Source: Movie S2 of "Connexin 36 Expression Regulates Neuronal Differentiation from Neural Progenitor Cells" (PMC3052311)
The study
The authors use lentiviruses to lower or raise the gap junction protein connexin 36 (Cx36) in rat neural cultures, and test what this does to cell coupling and to the cell types that form.

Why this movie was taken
It is the control in a photobleaching (FRAP) test of dye passage between cells. Primary striatal neurons from E18 rats were transduced at 3 days in vitro and filmed 7 days later. The caption says only "control"; from the methods this should be the scrambled shRNA virus. Cells were loaded with carboxyfluorescein diacetate (CFDA), a dye that can pass through gap junctions. One cell within a cluster was bleached; which one is not marked. Single panel, confocal, 40x oil objective with zoom. Colours appear to code fluorescence intensity (black/blue low, yellow/white high). The vector backbone also carries EGFP, whose contribution is not stated. Methods: bleaching for 5 frames (30 s in total), then images every 20 s for 15 min (45 frames); the file has 64 frames, so exact timing is unsure. No clock or scale bar.

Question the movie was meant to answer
After one cell is bleached, does its fluorescence change over time, how much, and what happens in neighbouring cells?

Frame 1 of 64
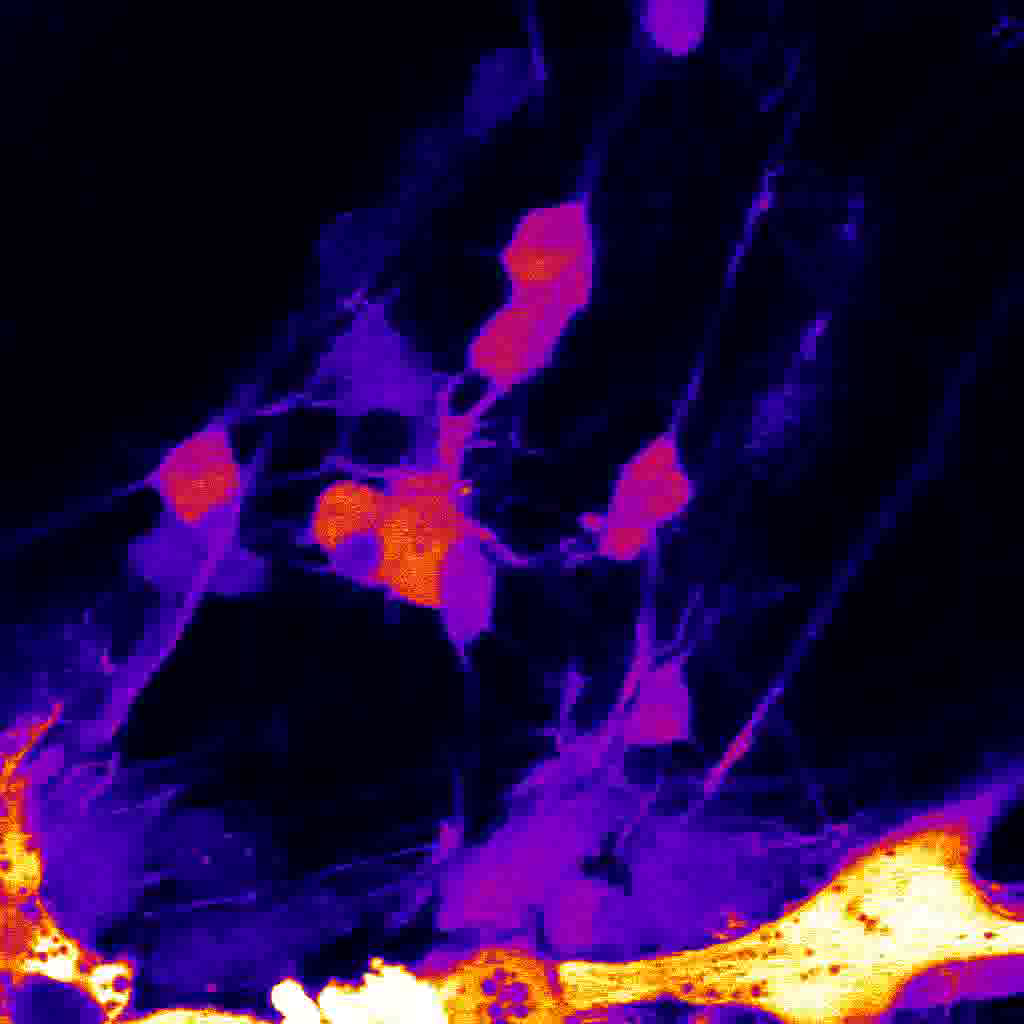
These embryonic striatal cells have cleaved CFDA with their own esterases and trapped the product, carboxyfluorescein, a charged dye that crosses membranes poorly but is small enough for gap junctions. These junctions form where connexin hexamers, Cx36 among them, dock between touching cells and let ions and small metabolites pass. Bleaching destroys the dye in one cell, so later recovery should depend mainly on intact dye arriving from coupled neighbours. The scrambled virus should leave Cx36 intact, making this the reference for knockdown. Any EGFP contribution would be too large to cross the channels.

At this point the cells hold very unequal amounts of signal. Small, compact, probably neuronal somata extend thin processes and gather in clusters; the central group holds strong signal and directly abuts a dimmer cell, while a process reaches toward a soma nearby. Broad, dim, flat cells, possibly glia, spread beneath, and the very bright, vacuole-dotted cells along the edge may be heavily loaded or rich in EGFP. Sharp intensity steps between touching cells suggest that dye has not equalised freely, though different EGFP levels, cell thickness or esterase activity could also produce them. No cell is unmistakably bleached, so this is probably the baseline, and contact alone does not prove coupling.

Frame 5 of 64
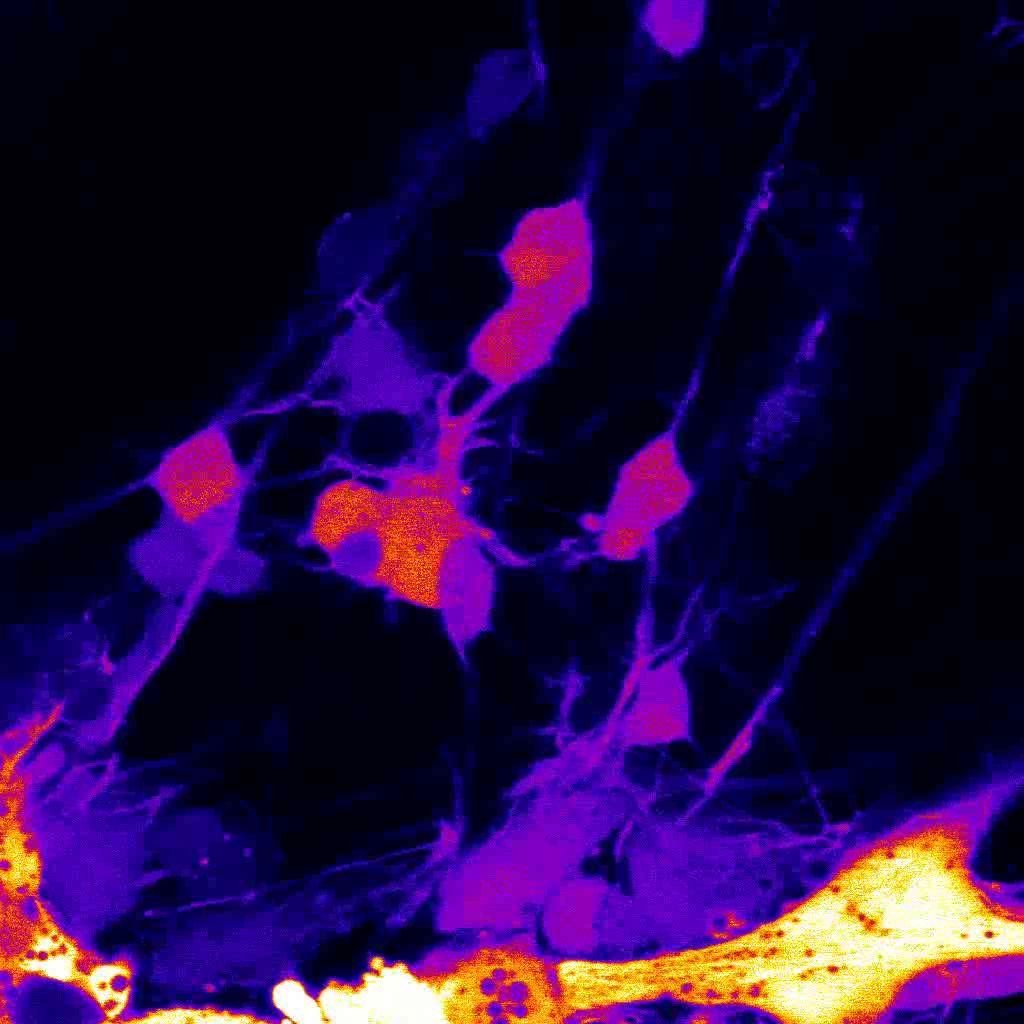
The cells are holding their dye steady: none has yet lost its signal abruptly, so this still looks like the baseline before bleaching. The central bright cell and the dimmer one pressed against it keep the same sharp step in intensity, and the paired somata above and the soma across the gap are also unchanged. Carboxyfluorescein therefore leaks out slowly, if at all, over these few frames, and imaging alone bleaches little. The fine processes look crisper only because the image is clearer, not because they have grown.

The lasting step does not show that the neighbours are uncoupled. Weak coupling might move dye too slowly to see here, and immobile EGFP or differences in cell thickness could hold an intensity difference even if free dye were exchanging. That is why bleaching is needed: it would create a sudden deficit in one cell, which dye from coupled neighbours could then refill.

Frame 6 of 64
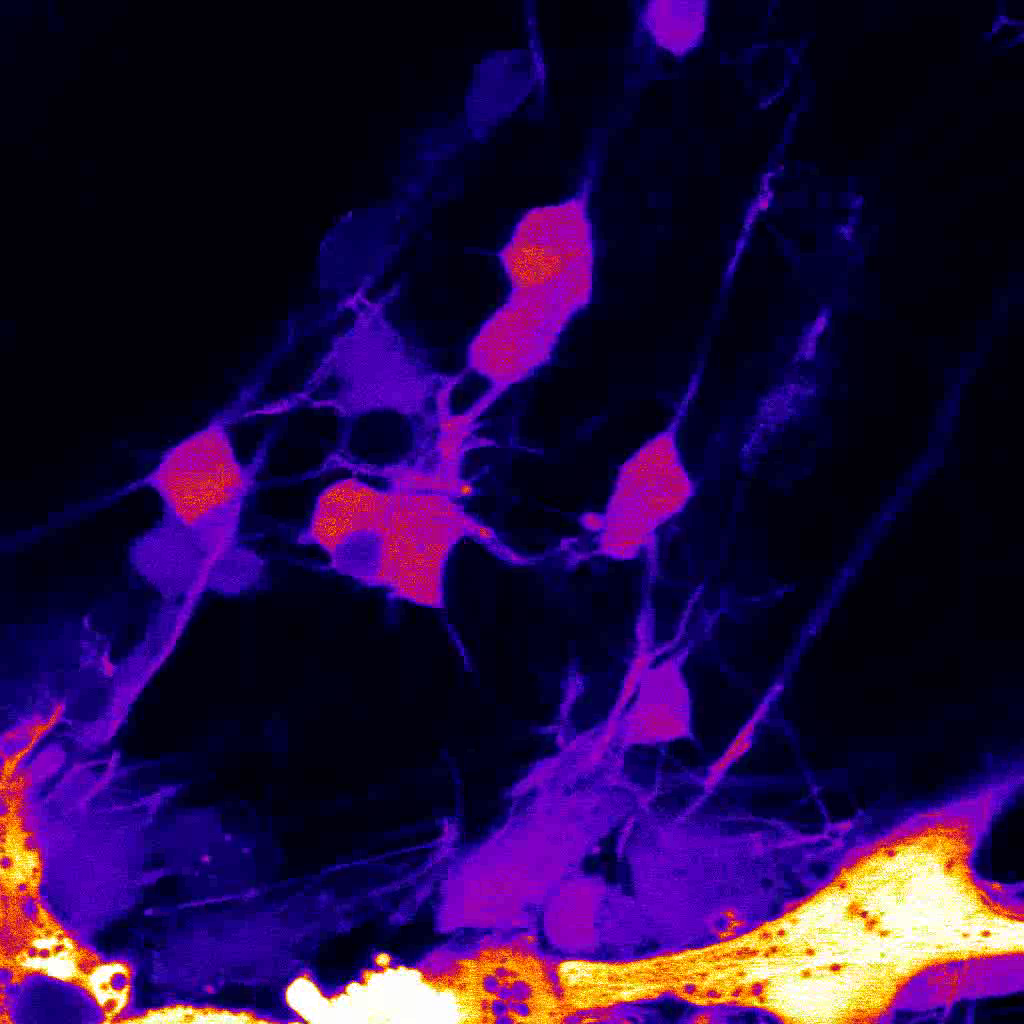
The bleaching laser has now destroyed the dye in one cell: the dimmer soma pressed against the central bright cell has fallen by more than nine tenths, to near background, and the faint process trailing below it has gone dark too. So complete a loss between two frames fits photobleaching, probably about 30 s of it between these images, better than leakage. It also suggests that any EGFP there was bleached too, or was scarce. A thin process from the central cell's tip, now uncovered, keeps its dye.

The central cell also dims, by about a quarter beside the target and an eighth in its far lobe, which may be a separate cell. The loss follows physical links: the processes leaving this cell dim, as do the near ends of the lower paired soma and of the soma across the gap, by about a tenth each, while unlinked cells at similar distances do not. Scattered light alone would not pick out linked cells. The laser probably clipped the central cell, and dye from its processes and partners then mixed in; alternatively, dye drained through junctions into the emptied target. The target now has a deficit to refill, and its recovery will be the better test.

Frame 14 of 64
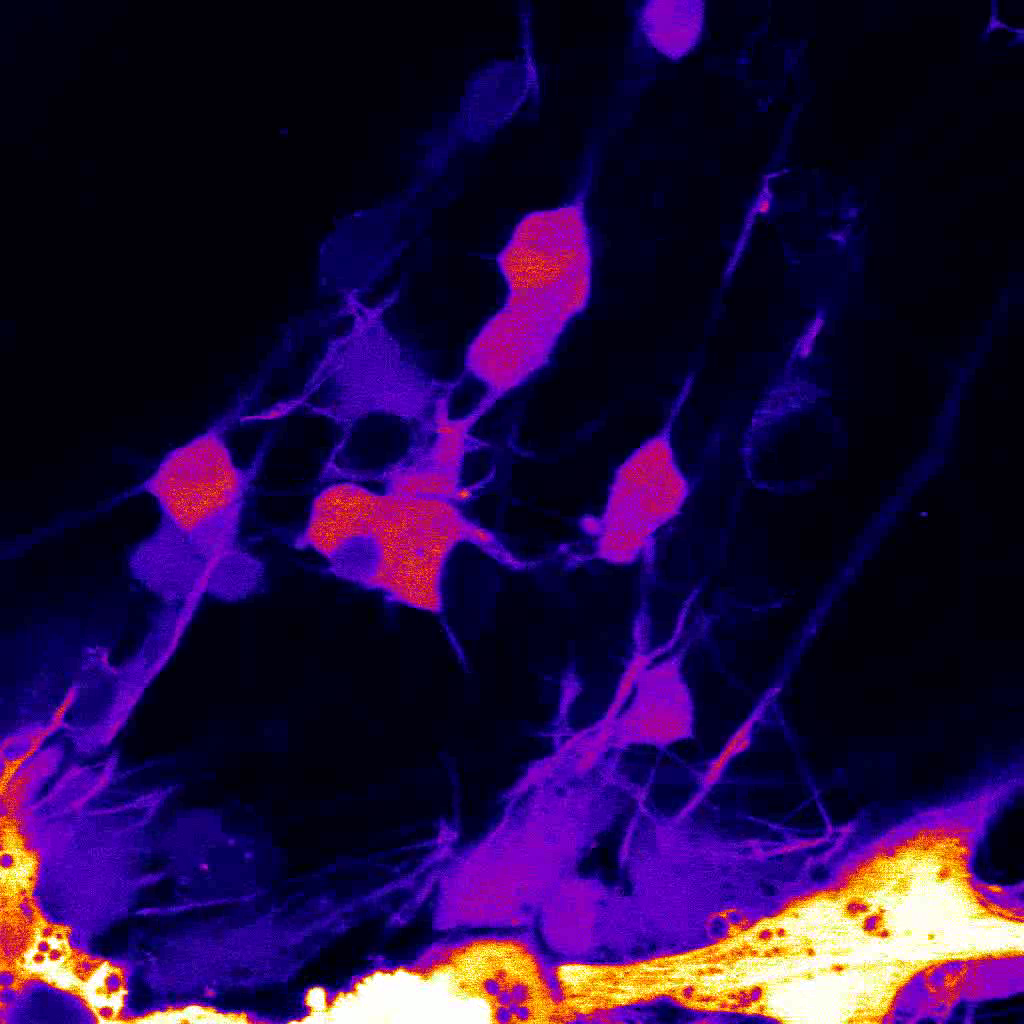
The bleached soma regains only a trace of dye, about 7% of what it lost, and the gain is already slowing although a dye-filled neighbour presses against it. Weak flow through junctions could supply this, but so could unbleached dye in the target's own out-of-focus cytoplasm, or fluorophore recovering from a reversible dark state. Had the neighbour dimmed mainly by draining through open junctions, the target should now be filling steadily, so direct bleaching of the central cell looks the likelier cause of its loss.

The central cell's side next to the target regains about a quarter of its own loss within the first few frames and then levels off. It stays dimmer relative to the far lobe than before bleaching, and the far lobe rises slightly instead of losing dye. The quick gain therefore probably comes from other parts of the same cytoplasm and its processes, not from the far lobe, which may be a separate, poorly coupled cell. The near end of the lower paired soma does not recover.

The other somata are nearly steady. A ring-shaped outline emerging farther away suggests a slight focus shift or a swelling cell or vacuole, so small gains need caution.

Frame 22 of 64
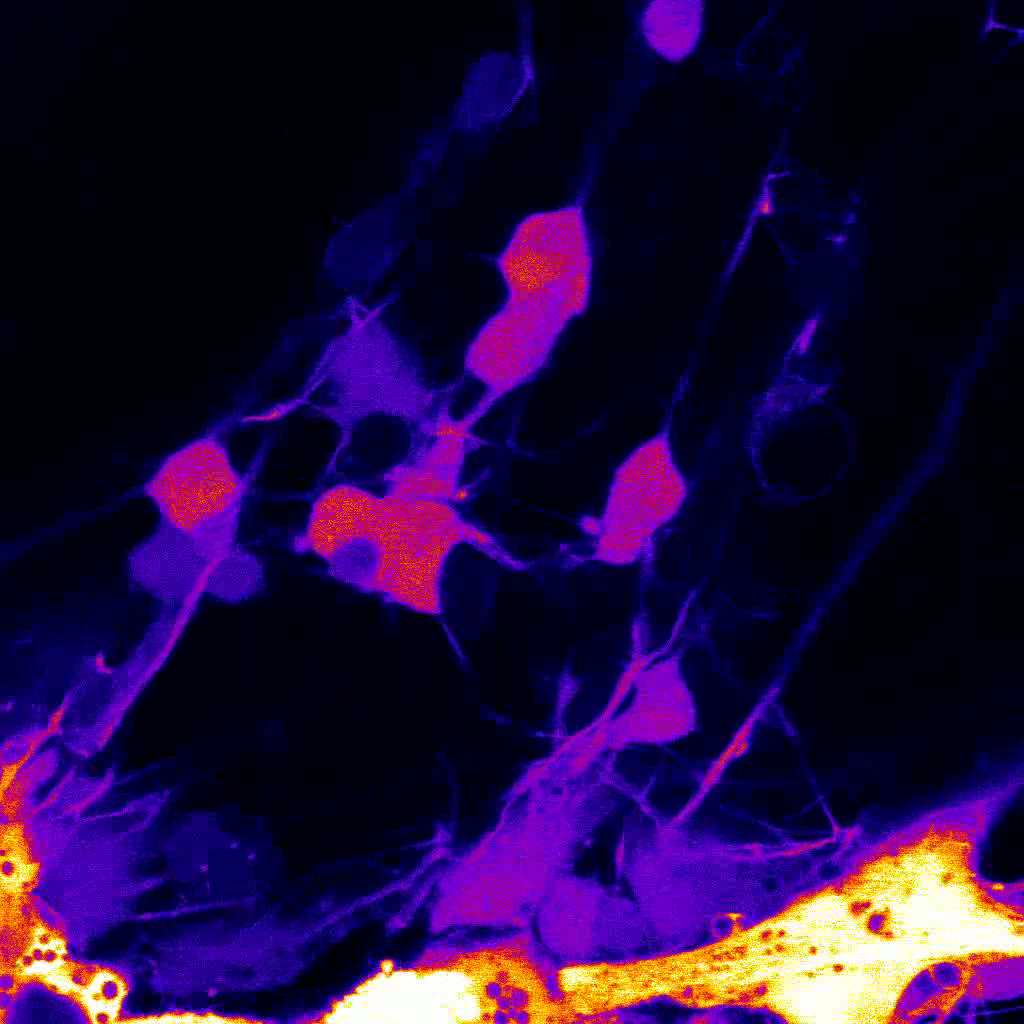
The bleached soma has stopped gaining after a small early recovery. It has regained roughly a tenth of the lost signal, most of it within about five frames, and is still nearly empty beside its dye-filled neighbour. If imaging runs at the stated 20 s interval, that is a time constant of nearly two minutes. Steady flow from a full neighbour should go on filling the cell, so this early plateau fits a small reserve within the target, or a brief or very weak transfer. Cx36 could still be present: in other systems only a low fraction of its channels seems to be open at once (PMC8899287), and its acidic pore strongly favours cations (PMC10008584), so this negatively charged dye may barely pass.

The neighbour has also stopped gaining, and its two lobes remain unequal, the side toward the target staying about a tenth dimmer than the far lobe although they matched before bleaching. Dye is therefore not evening out freely between them, which favours two weakly coupled cells or a large immobile share of the signal.

The flat cells below are alive and moving: the dark gap between two of them widens by about a third, and a nearby soma separates slightly from the process beside it. Such reshaping alters local thickness, so small intensity changes there do not indicate dye transfer.

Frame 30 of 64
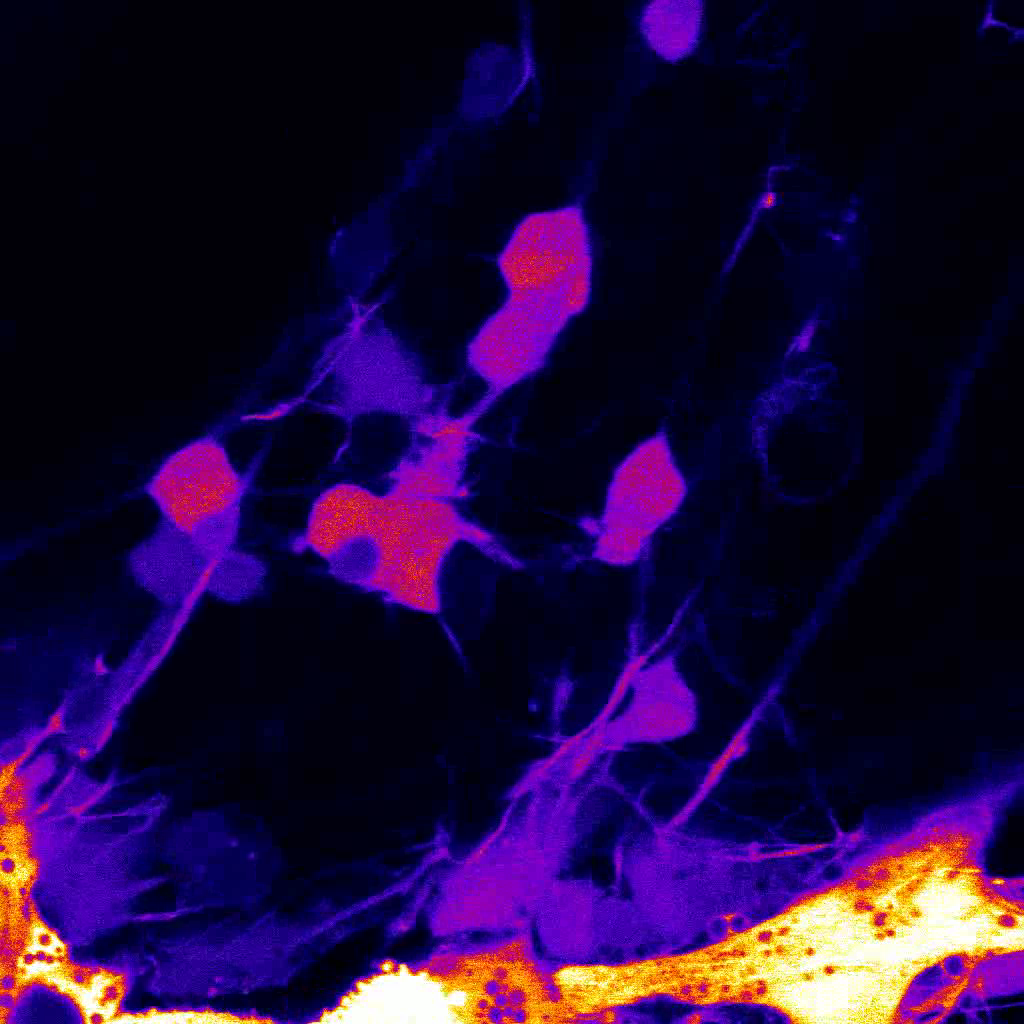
The bleached soma gains no more dye: its faint haze is flat or slightly weaker over this interval. The central cell next to it loses about 5% of its signal, yet the paired somata and other cells not touching the target fade by about as much. A shared cause, such as slow bleaching by imaging, dye leakage or a small focus shift, therefore explains the loss better than drainage through junctions. Further dye transfer across this contact is very slow or undetectable, which does not show whether Cx36 is present.

The surrounding cells stay active. The flat cells below the cluster keep drawing apart, and their gap grows by another third, so their margins are probably retracting. The very bright, vacuole-dotted cell at the edge of the field now thins along its upper margin: the signal there falls by about a third and a bright fold begins to show behind it, consistent with retraction or a change in its height. Its still brighter neighbour keeps reshaping the rounded blebs it has carried since the start. Blebs typically form when cortical contraction forces cytoplasm against weakly anchored membrane; stress or heavy loading could be the cause, but cell death is not shown.

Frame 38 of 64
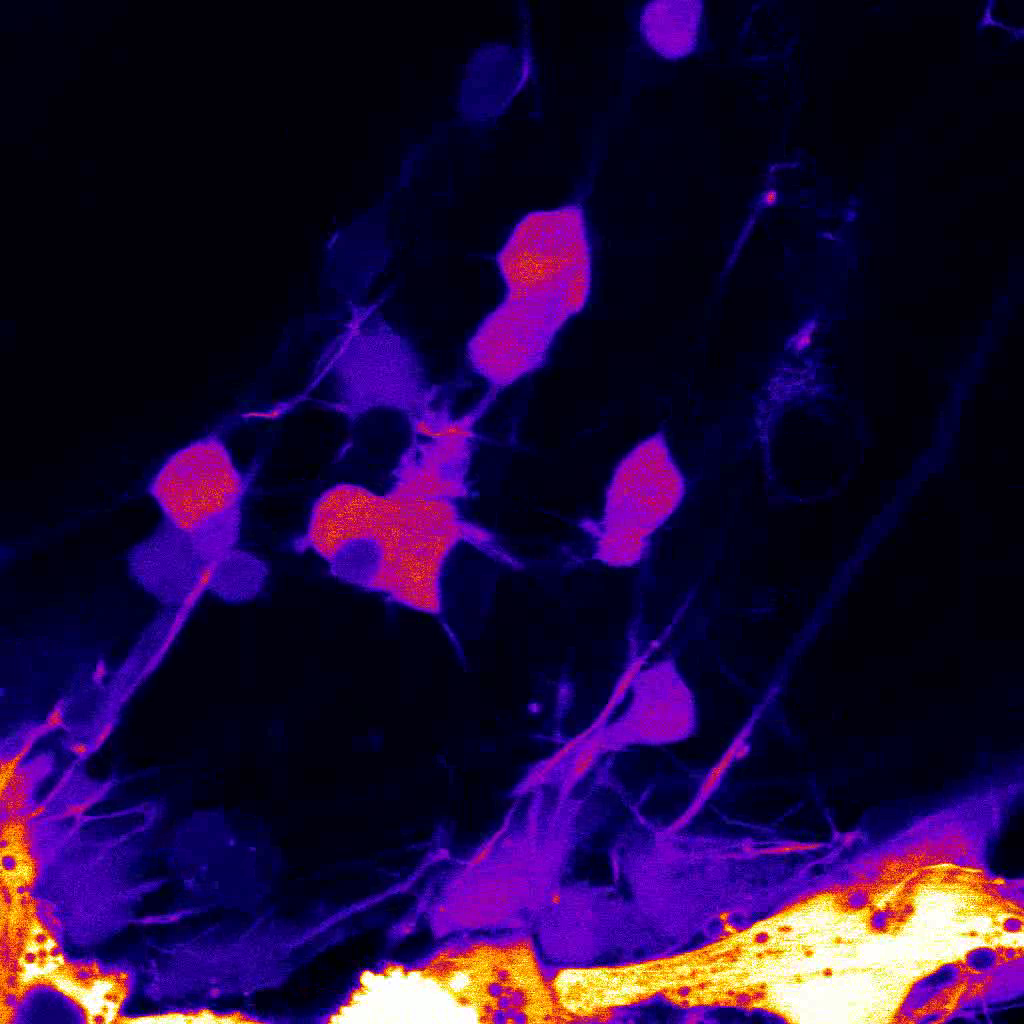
The bleached soma remains almost empty, its faint haze no clearer than before, while the dye-filled cell pressed against it holds its signal. If the stated interval applies, between ten and eleven minutes have passed since bleaching. The neighbour is neither draining nor fading further, so its earlier slight loss was probably not the start of a flow into the target. Any exchange across this contact is too slow to see here, whether the channels are absent, closed or poorly permeable to this dye.

The cells around it keep remodelling. Below the cluster, the soma beside the neurite bundle draws farther away, widening the slit between them while its base stays attached; local loss of adhesion or cortical tension could do this. Small rounded swellings begin to stand out on thin processes, most clearly on the horizontal bundle near the bright edge cell, where local signal nearly doubles. Cytoplasm or vesicles may be gathering there, an early sign of beading, perhaps under stress. The very bright cell at the edge of the field goes on thinning along its upper margin, and the fold behind it sharpens. Its blebbing neighbour still carries rounded protrusions.

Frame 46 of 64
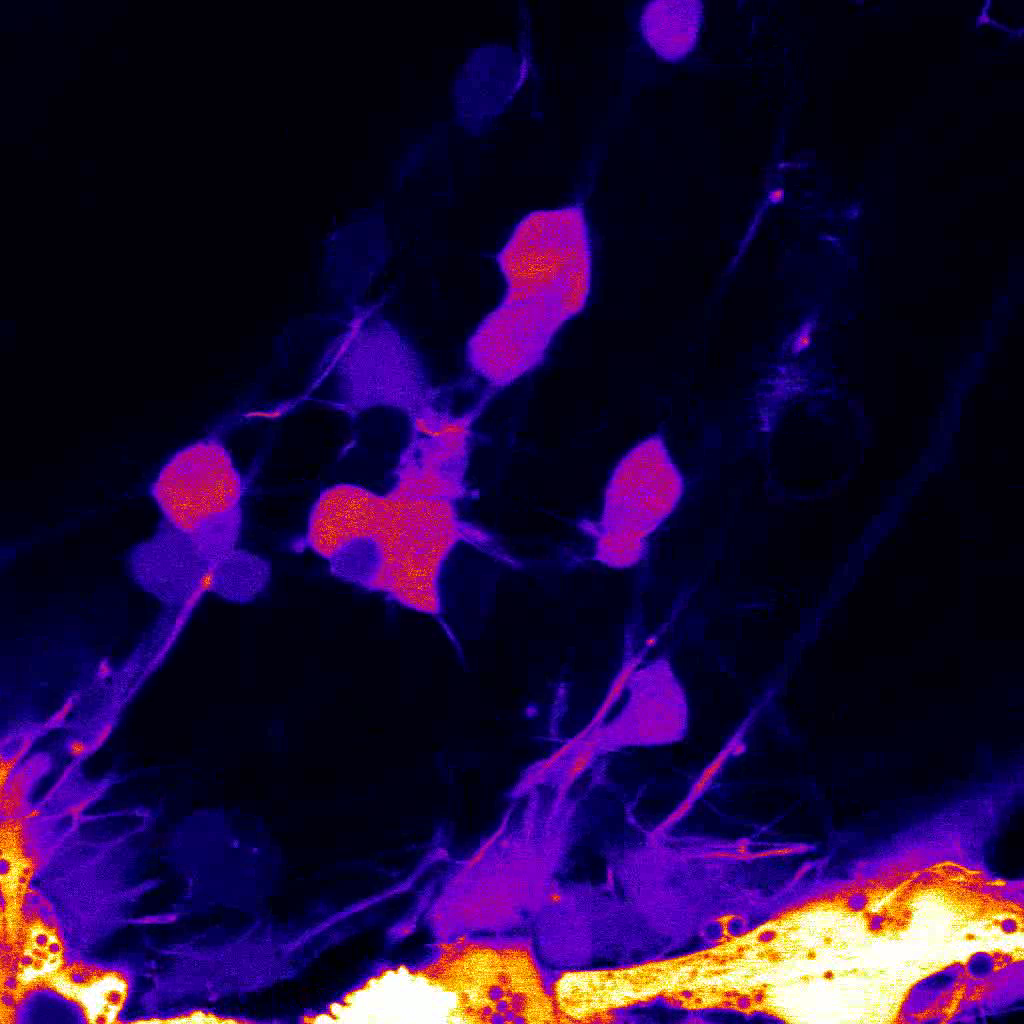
The bleached soma still has not refilled. It shows the same faint haze, and the dye-filled cell against it keeps its signal and its sharp step at the contact. If the stated interval applies, about thirteen minutes have now passed since bleaching, so any further flow of carboxyfluorescein here is too slow to see. This argues against strong dye coupling at this contact, but not against junctions that pass mainly ions.

The flat cells below the cluster lose their fine, branched contacts near the bright edge cell: the junction point where the branches met fades over successive frames, while the thicker process leading toward it persists. Filopodia-like branches are probably detaching or retracting as their actin turns over, though some may have left the focal plane, since delicate processes elsewhere also fade. Beading spreads at the same time: a rounded bright swelling appears on the process beyond the soma that pulled away from its bundle, and another brightens on the neurite below the left bright cell, while the somata keep their dye. Dye-filled cytoplasm may be collecting in swellings under stress, or in vesicles. The edge cell's dimmer upper margin thins only a little more.

